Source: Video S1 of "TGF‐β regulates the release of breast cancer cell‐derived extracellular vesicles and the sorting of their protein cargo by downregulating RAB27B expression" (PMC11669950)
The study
The authors treat cultured human breast cancer cells with the cytokine TGF-β, or with vehicle buffer, and examine the release and protein content of extracellular vesicles.

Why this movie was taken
Videos S1 and S2 accompany the reporter assay comparing vehicle- and TGF-β-treated cells, apparently MDA-MB-231. The caption gives no condition; by file order this is probably the vehicle control, but that is unsure. Cells express pHluorin-CD63 (green), a pH-sensitive fluorescent protein on the vesicle protein CD63: dim in acidic compartments, it brightens suddenly on reaching neutral pH, as when a multivesicular body fuses with the plasma membrane. Live TIRF-mode microscopy (HILO illumination, 100x lens) near the glass, after 2 days of treatment; single panel. Methods give 5 Hz acquisition; 450 frames would be about 90 s if every frame was kept (not stated). No clock or scale bar is visible in the two frames seen.

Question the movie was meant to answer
Do multivesicular bodies fuse with the plasma membrane in these cells, how often and where, and does this differ between treatments?

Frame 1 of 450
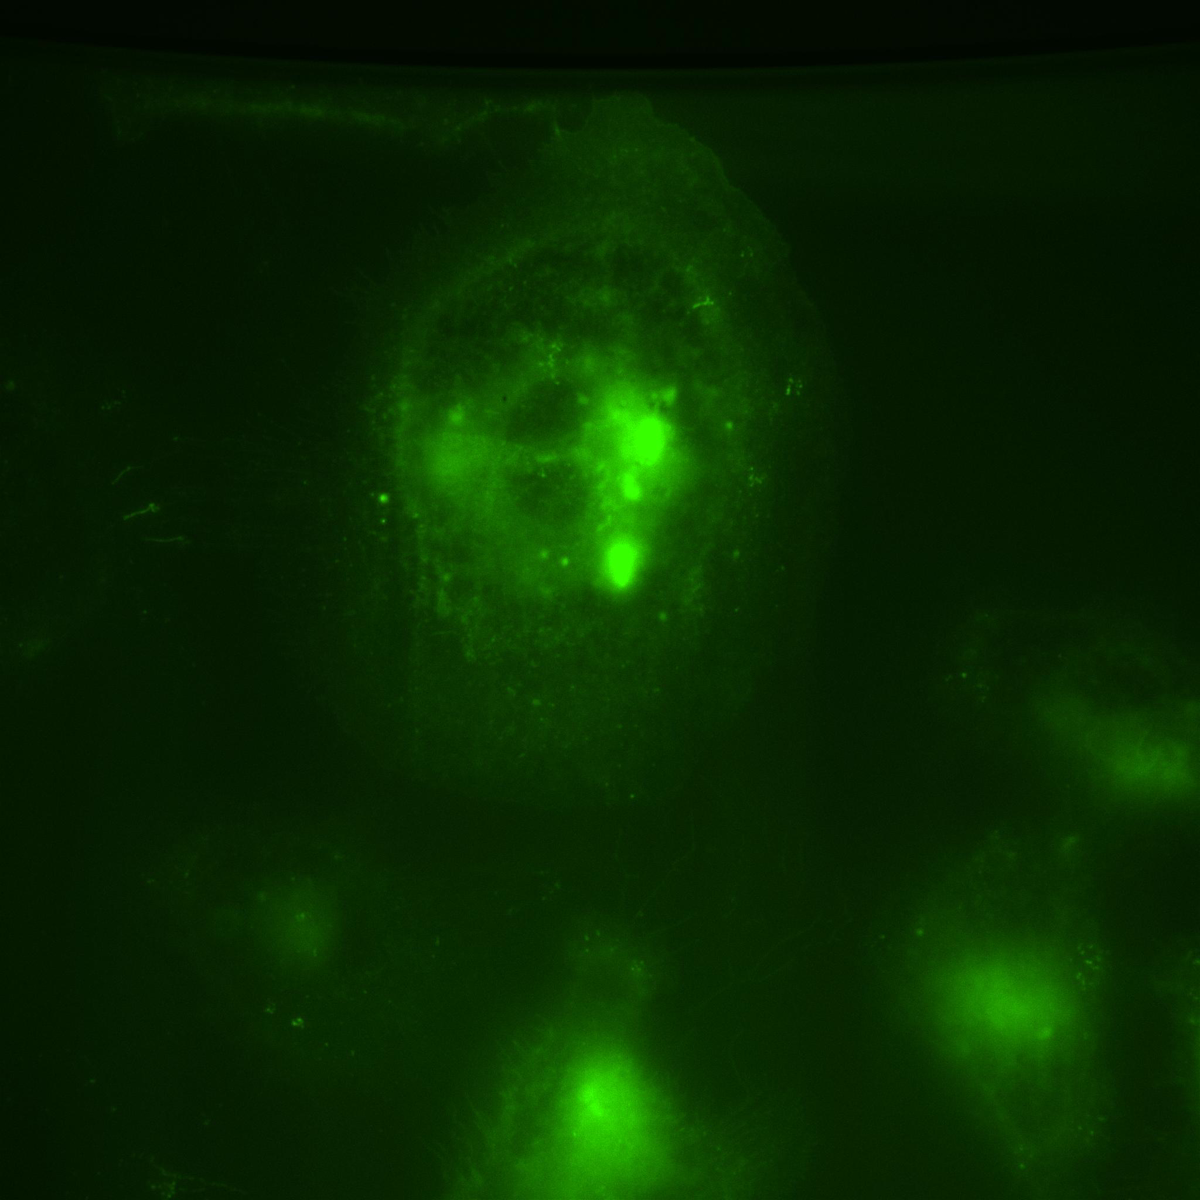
These breast cancer cells sort the tetraspanin CD63 into late endosomes, where inward budding of the limiting membrane creates multivesicular bodies packed with small vesicles. Most such bodies are known to mature toward lysosomes and degrade their cargo; some instead dock at the plasma membrane, fuse and release the vesicles as exosomes. The acidic lumen quenches the pHluorin on CD63, so fusion should appear as a sudden local flash as protons escape, followed by a decay as CD63 spreads in the membrane or vesicles drift away, or by a lingering spot if they stay attached. The experiment asks how often and where this happens, and whether TGF-β changes it.

At the start, the large, well-spread central cell carries CD63 already at near-neutral pH: a faint haze reaching its thin margin probably reports surface CD63, with fine puncta across its footprint. Its brightest masses, beside two dim oval areas that may be nuclei or vacuoles, are probably weakly acidic endosomes or newly made CD63 in the secretory pathway, bright from sheer abundance. Small clusters and short branched threads near and beyond the cell edge could be previously released vesicles or membrane left on the glass. Neighbouring cells glow more diffusely, probably from deeper pools. One frame cannot identify any spot as a fusion.

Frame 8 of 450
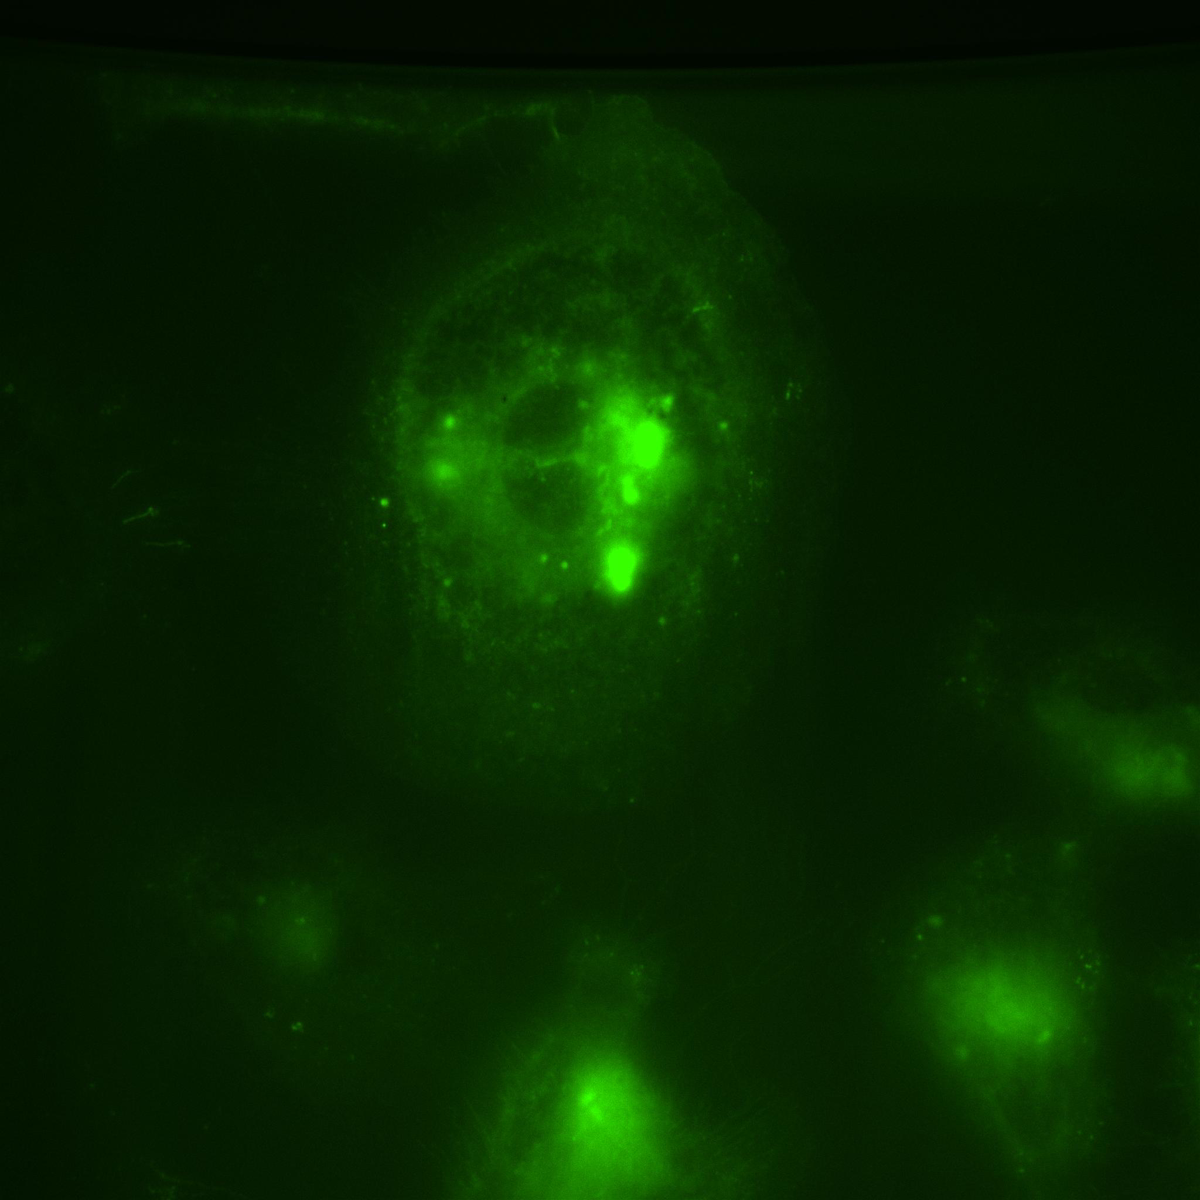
No multivesicular body convincingly fuses with the plasma membrane in this short interval, about 1.4 s if every frame was kept at 5 Hz. On the left of the central cell, a hazy CD63 patch resolves into compact spots, but a fusion should brighten one site alone. Here the dark ovals gain crisper borders and a neighbouring cell shows new internal detail at the same time, while the puncta and thin margin at the cell's base fade. The focal plane has probably shifted slightly deeper, so these are pre-existing internal compartments coming into focus.

That view strengthens the idea that the ovals lie inside the cell: CD63-bearing membranes crowd around them and run through the narrow strip between them, as expected of cytoplasm squeezed between two nuclei or nuclear lobes, though large vacuoles remain possible. The brightest perinuclear masses stay in place, consistent with a standing CD63 pool rather than a release event. The threads beyond the cell edge also persist, as attached material would.

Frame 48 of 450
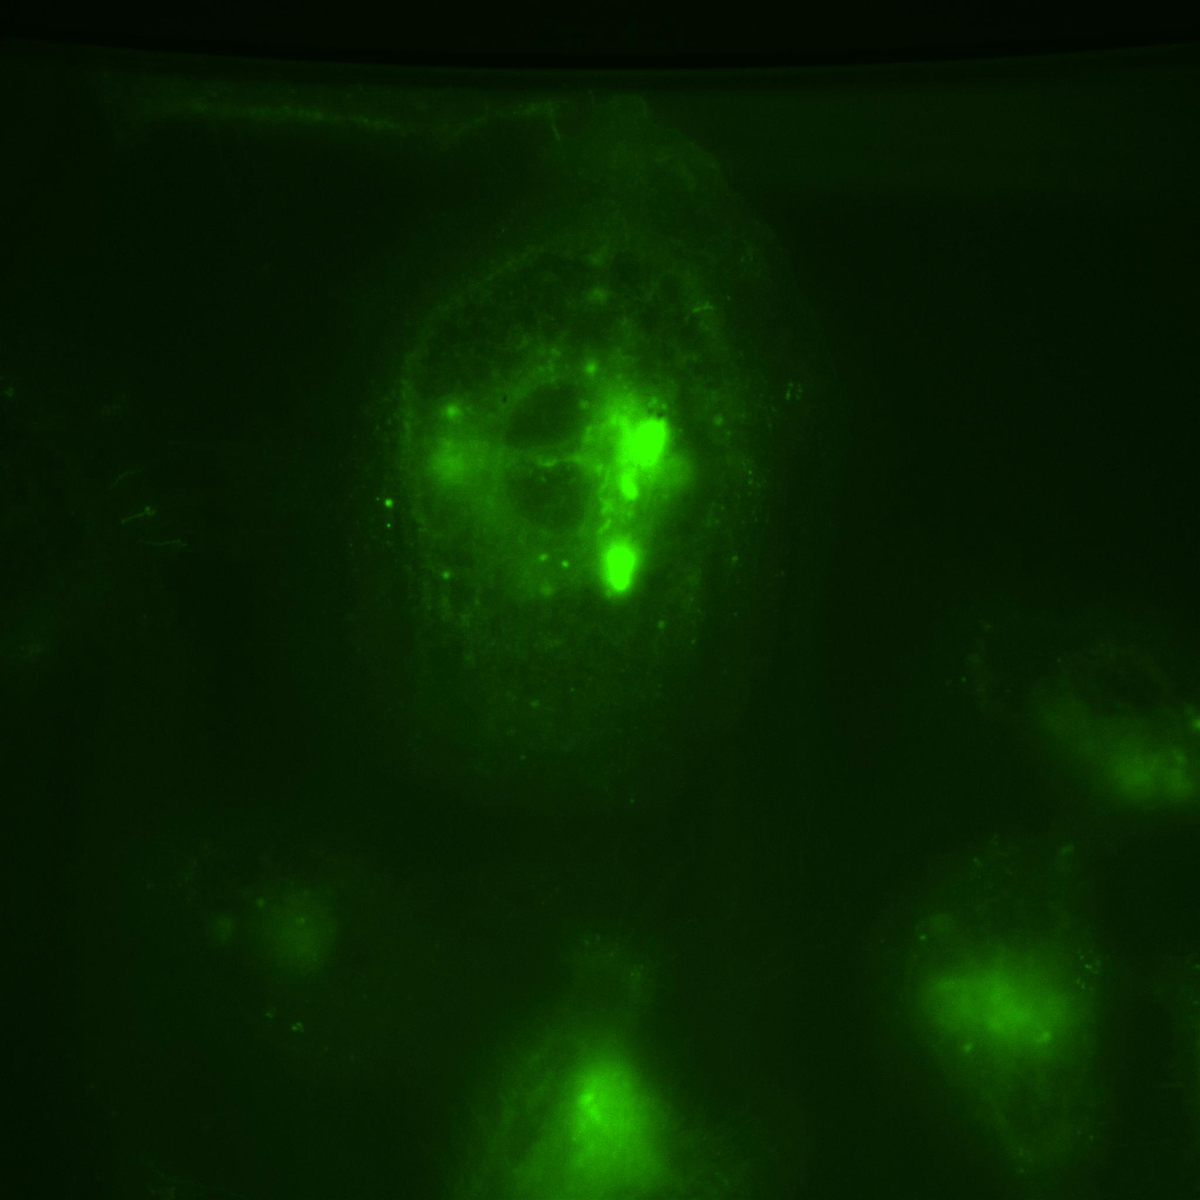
The central cell produces a clear fusion-like flash near its right margin, well away from the bright perinuclear masses. About 7 s into this interval, if every frame was kept at 5 Hz, a point-like CD63 spot rises from nothing to full brightness within about 0.4 s, halves in about 0.6 s, and widens into a faint halo as it is lost. pHluorin should behave this way when an acidic compartment opens to the medium and its CD63 spreads in the membrane. In HeLa cells, CD63 signals after multivesicular-body fusion lasted about 107 s on average (PMC5839777), so this brief event may be a small CD63 carrier fusing, or vesicles escaping quickly.

Endosomes are also being rearranged. The compact compartment on the left softens into haze, a small spot beside the brightest perinuclear mass fades, and one punctum above the dark ovals strengthens and persists. A faint, blurred spot begins to appear nearer the upper edge. These opposite changes fit movement in depth, perhaps along microtubules, better than a focal shift. Clusters just beyond the right margin stay put, as expected of material attached to the glass.

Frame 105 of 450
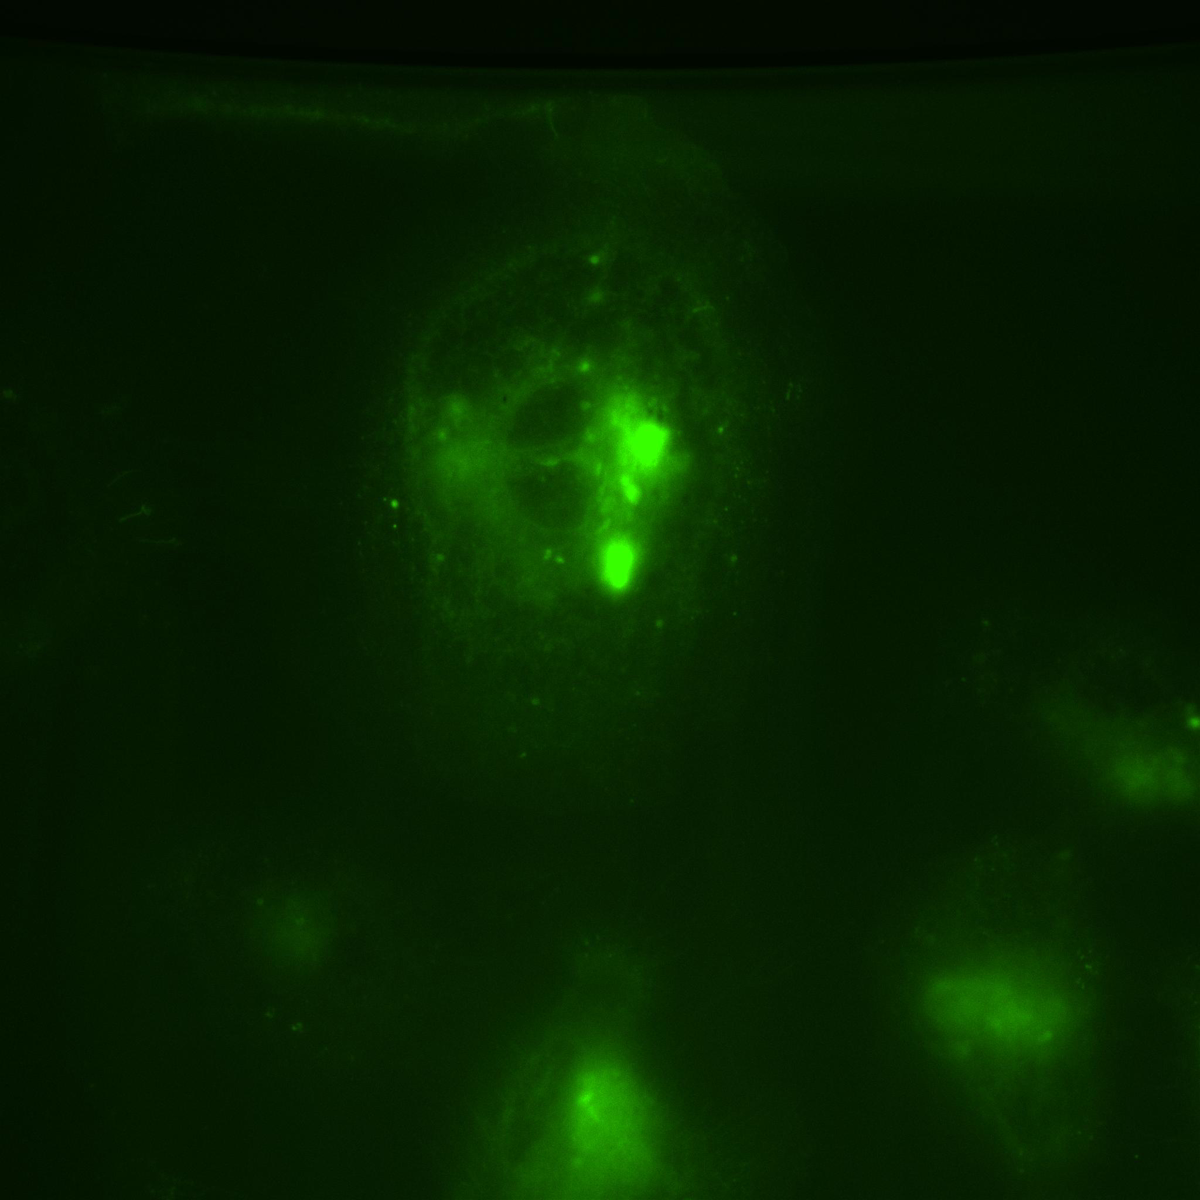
The central cell flashes three more times at its periphery, so CD63 compartments are probably fusing there repeatedly. Flashes at the upper-right and right margins each appear within one frame and halve in about 0.6 s, if every frame was kept at 5 Hz; the first widens as it fades, as CD63 spreading in the membrane would. A third, in the lower part of the cell, halves over about 1.6 s and stays compact, as if its CD63 remained clustered.

The blurred spot near the upper edge behaves differently. It brightens over about 2 s, then dims to roughly half over 10 s without a spreading halo, so an endosome rising into the illuminated layer and sinking again is likelier. A second punctum beside it sharpens over a few seconds and persists, perhaps as a docked endosome or lingering released material.

Two small endosomes below the ovals draw together, while one on the left fades late. A punctum at the left edge creeps inward, so it probably rides on the cell rather than the glass. Threads lying farther out on that side creep slightly the opposite way. The surface haze dims across several cells, probably through photobleaching.

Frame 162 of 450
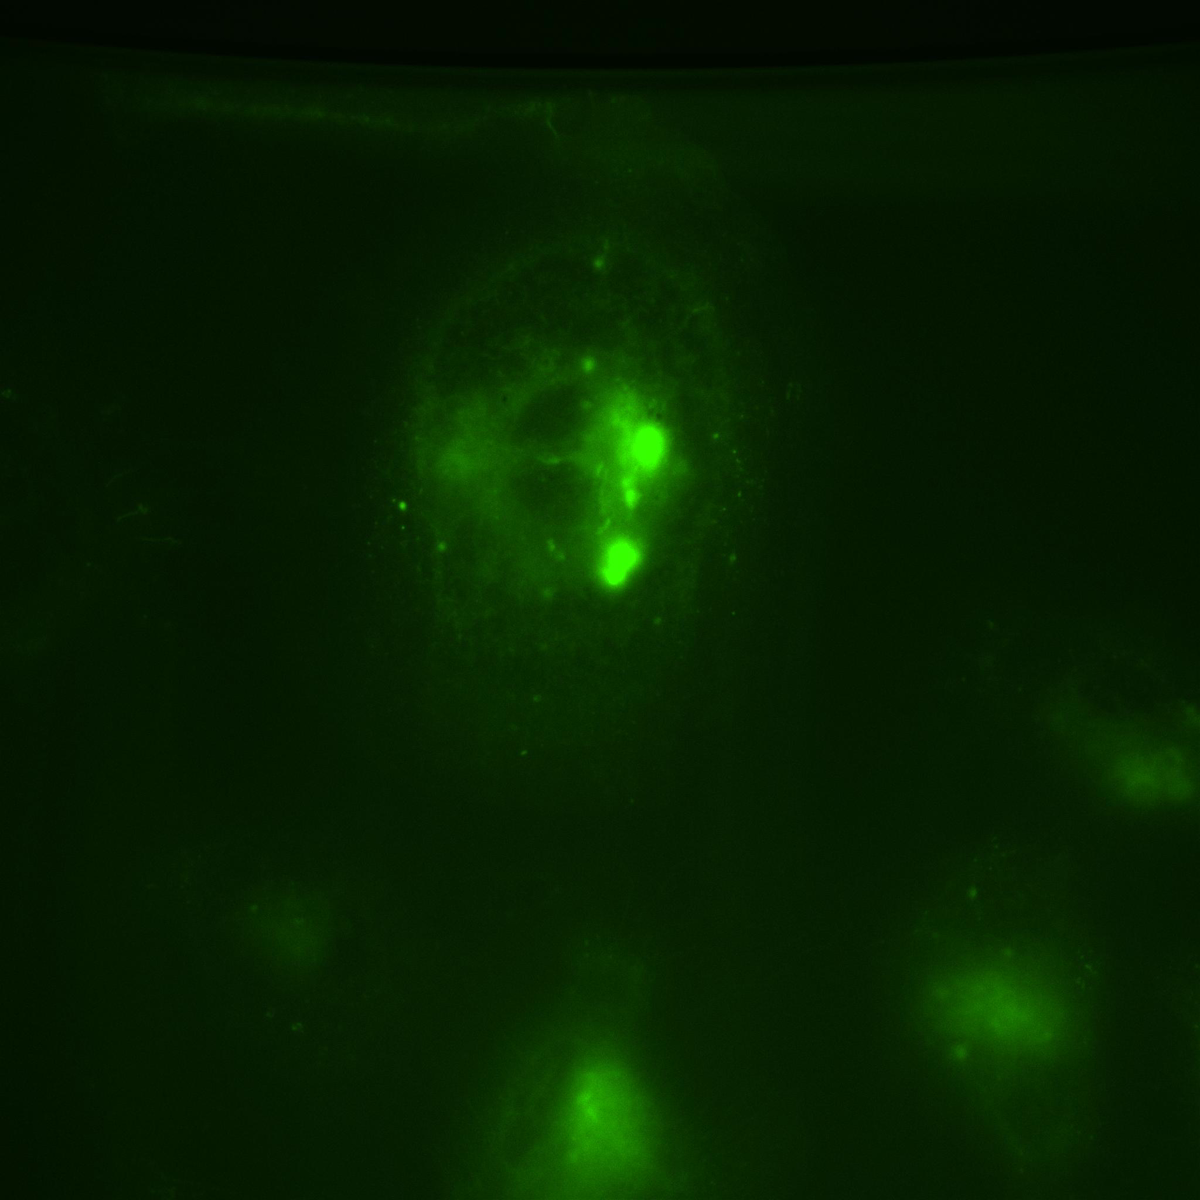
Peripheral flashes continue in the central cell: one in its lower part, one at the upper right, and two in the same frame at the right and left margins. Each reaches full brightness within one or two frames and halves in about 0.4–1.2 s, if every frame was kept at 5 Hz. The left one visibly widens as it fades, the pattern expected when a compartment fuses and its CD63 spreads. The right one lies very close to the earlier right-margin flash, so release may recur at one site.

In the lower-right neighbour, a CD63 punctum brightens near the upper margin in about 0.4 s and is still present nearly 6 s later. Fusion with vesicles staying attached would fit, but the spot also changes from elongated one way to elongated the other and shifts toward the margin, which favours a mobile endosome or tubule.

The earlier upper-edge candidate in the central cell vanishes within a few seconds, while the punctum above the ovals persists as a resident endosome would. The lower perinuclear mass becomes two-lobed. The left-edge puncta keep creeping inward as threads farther out creep away from the cell, so the margin is probably retracting or carrying its puncta by retrograde flow.

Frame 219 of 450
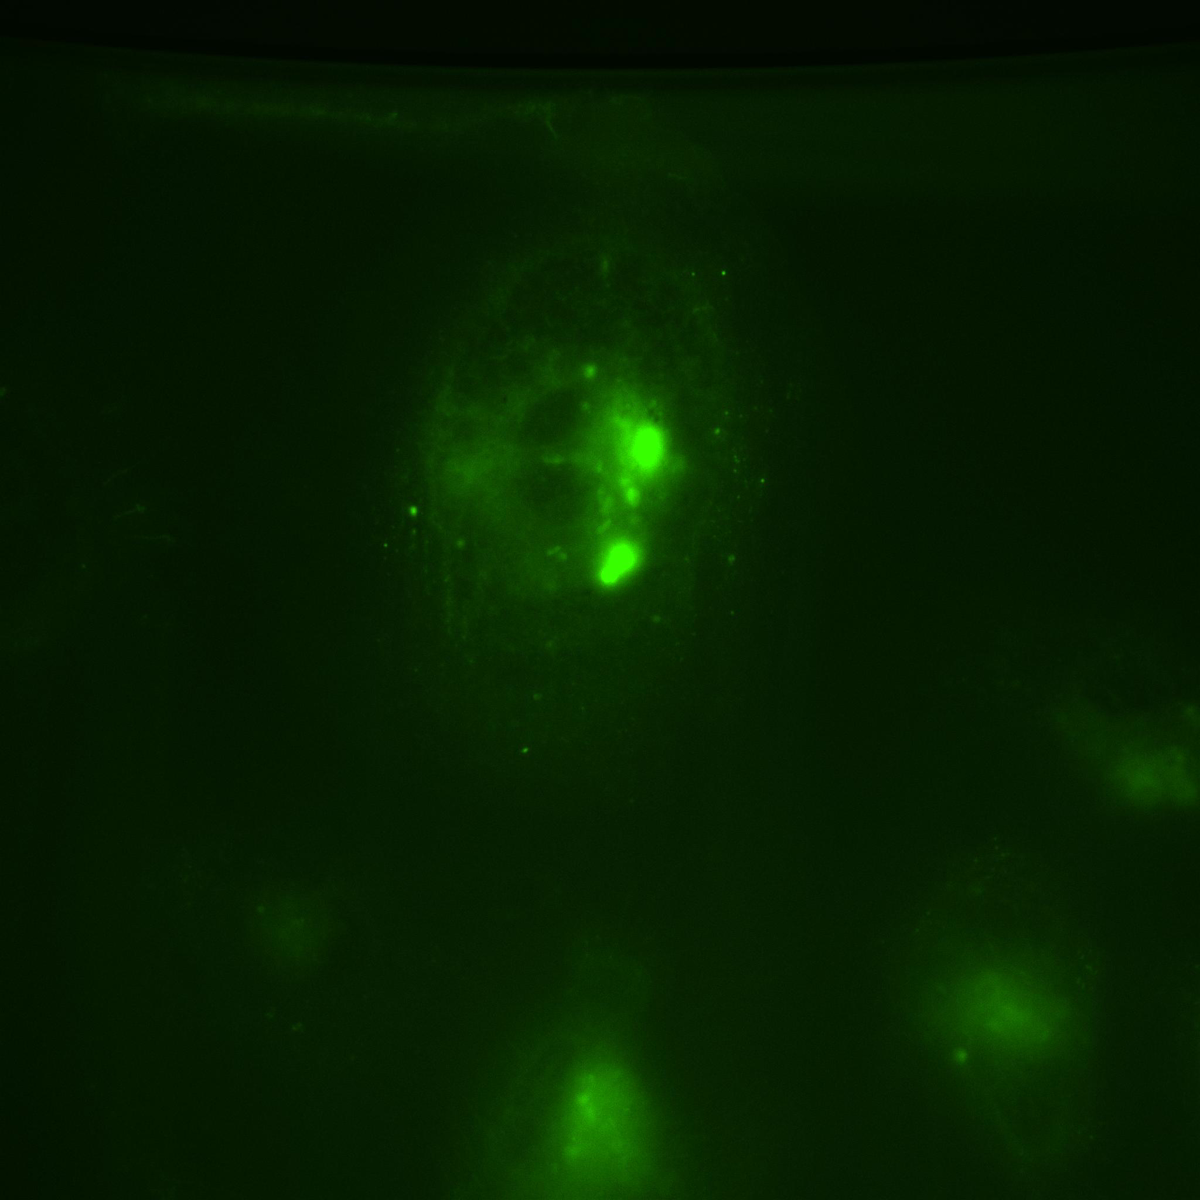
The central cell releases or exposes CD63 at its periphery most often so far, with five flashes. Three come within about 1 s near the end of the interval, if every frame was kept at 5 Hz, at the right and upper-right margins. An earlier one near the top appears in one frame, widens over the next two or three and is gone within about 1.5 s, strongly suggesting fusion with CD63 spreading in the membrane. A fifth lies in the thin lamella beyond the upper tip. The sharp upper-right spot instead stays compact and fixed while it dims, so it is neither one-frame detector noise nor a passing particle; attached released vesicles would fit.

In the lower-right neighbour, the punctum holds for about 0.4 s, then becomes a broad, dim patch in a single frame. Sudden spreading after fusion is possible, but the patch later condenses into a faint spot, which favours a compartment changing depth or shape.

The punctum near the central cell's upper edge dims to a faint thread. The left side keeps drawing inward, with a punctum inside the margin moving farther than the one at the edge, while right-edge puncta barely shift. Threads beyond the left side slide outward. The lower perinuclear mass elongates.

